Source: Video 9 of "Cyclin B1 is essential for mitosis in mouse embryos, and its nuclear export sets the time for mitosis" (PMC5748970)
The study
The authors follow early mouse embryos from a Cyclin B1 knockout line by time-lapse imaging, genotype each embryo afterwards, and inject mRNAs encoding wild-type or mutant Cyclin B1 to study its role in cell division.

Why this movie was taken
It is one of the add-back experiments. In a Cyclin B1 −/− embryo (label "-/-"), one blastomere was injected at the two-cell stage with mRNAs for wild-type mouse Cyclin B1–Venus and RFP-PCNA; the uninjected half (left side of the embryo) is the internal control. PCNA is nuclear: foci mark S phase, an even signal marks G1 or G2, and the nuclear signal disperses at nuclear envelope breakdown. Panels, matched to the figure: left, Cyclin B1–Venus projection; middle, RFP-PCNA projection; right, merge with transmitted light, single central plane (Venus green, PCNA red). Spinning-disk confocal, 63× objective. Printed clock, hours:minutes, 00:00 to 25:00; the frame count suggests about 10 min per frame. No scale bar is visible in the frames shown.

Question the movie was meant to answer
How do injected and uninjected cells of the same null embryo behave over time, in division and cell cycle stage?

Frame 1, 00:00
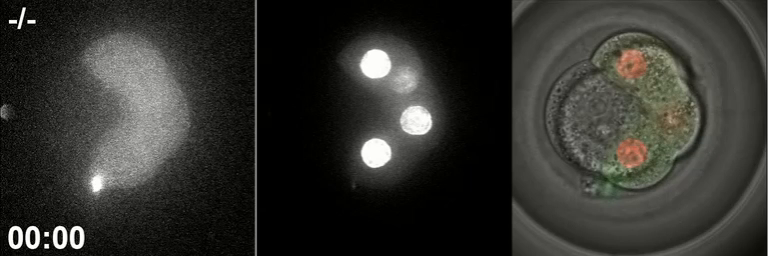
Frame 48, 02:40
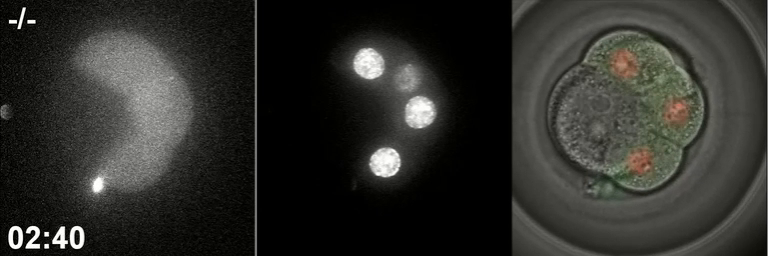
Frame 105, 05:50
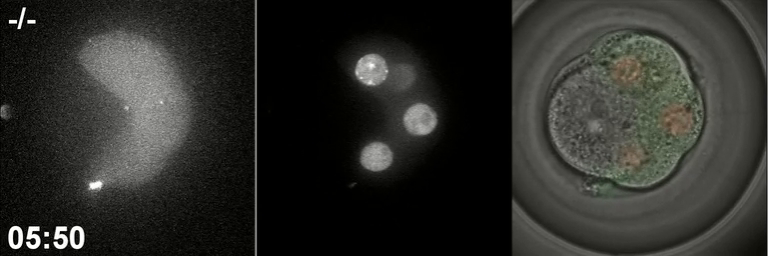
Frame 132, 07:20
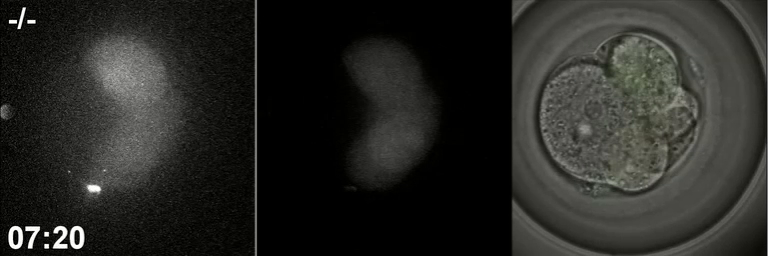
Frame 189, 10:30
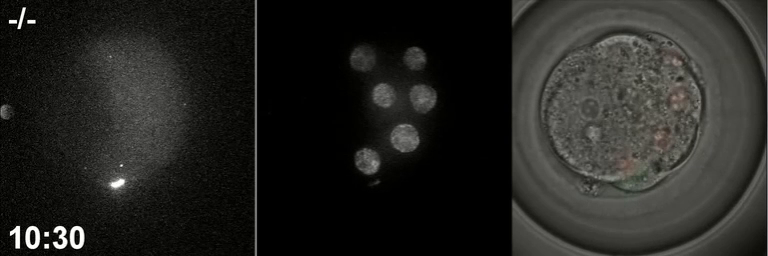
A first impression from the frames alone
The null half may be one undivided two-cell-stage blastomere, not two four-cell-stage blastomeres. Seen: the uninjected half is a large mass with one continuous rim and no visible internal border. At 07:20 its outline is roughly 1.5 times as wide as the rounded upper injected cell next to it (eye estimate from the sheet). Geometry: with equal starting blastomeres, a cell two divisions behind should be about 1.6 times as wide, and a cell one division behind about 1.26 times. Inference: the ratio favours a single blastomere that never completed the division after injection, an earlier failure than in the companion null embryo, where both cells divide. Two stacked blastomeres in one plane could look similar.

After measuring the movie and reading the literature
Null half probably holds two stacked cells
The uninjected half of this Cyclin B1-null mouse embryo looks like one big cell in the middle of the movie, but early frames show two overlapping outlines and two nucleus-like bodies, so it most likely divided once and then stopped, as the paper says.

The test that would settle this, a z-stack or a membrane or DNA label of the uninjected half, is not in the files. The size test, which I could run, does not decide. The conclusion therefore rests on outlines in transmitted light, in one embryo, and on the authors' own count.

The first reader asked whether the uninjected half of this Cyclin B1-null embryo is one cell that never divided after the two-cell stage. The impression is fair: around frames 129-151 that half has one smooth rim and looks much wider than the injected cell rounding up beside it.

Earlier frames look different. In 9 of 9 time points sampled from frames 1 to 25 there are two nested outlines, a thin sharp one and, 11-14.5 pixels inside it, a thick defocused one. Both the inner rim and the granular crescent outside it lack Venus at all 9, so neither is likely to belong to an injected cell. The rim test finds 77-100% on overlapping cells in the Video 1 null embryo. It also has a high floor: 32% and 43% on single-cell rims in Video 6, and 71% at frame 130 here. I therefore rely only on the early frames, where the rims are also plain by eye.

The half contains two nucleus-like bodies, a ring and a bright spot, about 30 pixels apart at first and overlapping in projection later. These are eye readings; automatic tracking failed. In the Video 6 null embryo, whose four nuclei are PCNA-marked, an in-focus cell shows a ring-like nucleolus and a defocused cell shows a bright spot. That supports two nuclei at two depths, but without a label it remains inference.

Against my reading, the outer outline is 1.32-1.46 times the radius of the lower injected cell, between the 1.26 expected for one division behind and 1.59 for two. The inner outline gives 1.17-1.30.

The paper calls these "the two uninjected blastomeres" (Fig. 3 B) and says an uninjected blastomere usually divided once and then arrested. It also plots a minority of null embryos stopping at two or three cells, so even the alternative would be known. None of the three testable movies shows an undivided half; Video 8 has no uninjected half.

I put two stacked cells at about 93%. The apparent single cell is best read as an effect of projection and focus, and nothing new remains.

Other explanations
1) One undivided two-cell-stage blastomere. For: single outline at frames 129-151; outer-rim ratio 1.32-1.46 lies nearly as close to 1.59 as to 1.26; the paper plots some null embryos stopping at two or three cells. Against: two rims at 9 of 9 time points, two nucleus-like bodies, authors' legend. About 3%.
2) One binucleate cell. For: explains two nuclei. Against: two outlines. About 2%.
3) Inner rim belongs to a defocused injected cell. For: a fourth injected nucleus is dim, and the dark arc seems to continue under the lower injected cell. Against: Venus along the left inner rim is 34-40, against about 150 in injected cytoplasm, at 9 of 9 time points. About 1%.
4) Ring and spot are two nucleoli of one nucleus. For: no nuclear label. Against: in the Video 6 null cells where I could see it, one such body per nucleus. It would weaken the nuclear evidence but not the rims. Not given a separate probability.

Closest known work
PMC5748970 (source; passages, seven figures and supplement opened) is the nearest paper and the only one opened: same embryo, described as two arrested uninjected blastomeres, plus plotted minority classes at two or three cells. Nothing is left as new. Two searches returned no other Cyclin B1-null mouse embryo study; PMC7937639 (SIN3A and CCNB1 in pig embryos) was seen as an abstract only, and differs in species and perturbation.

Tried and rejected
A first double-rim count gave about 90% everywhere, including frame 133, and was discarded. Early traces at frames 4 and 7 hit the search limit. A circle over the whole null outline at frames 130/133 was unstable (76 and 66 px). Texture maps did not delimit nuclei. Automatic tracking of ring and spot jumped between granules. My earlier statement that size supports one division behind was narrowed: it used 4 time points and the inner rim, and with 9 time points and both rims it does not decide.

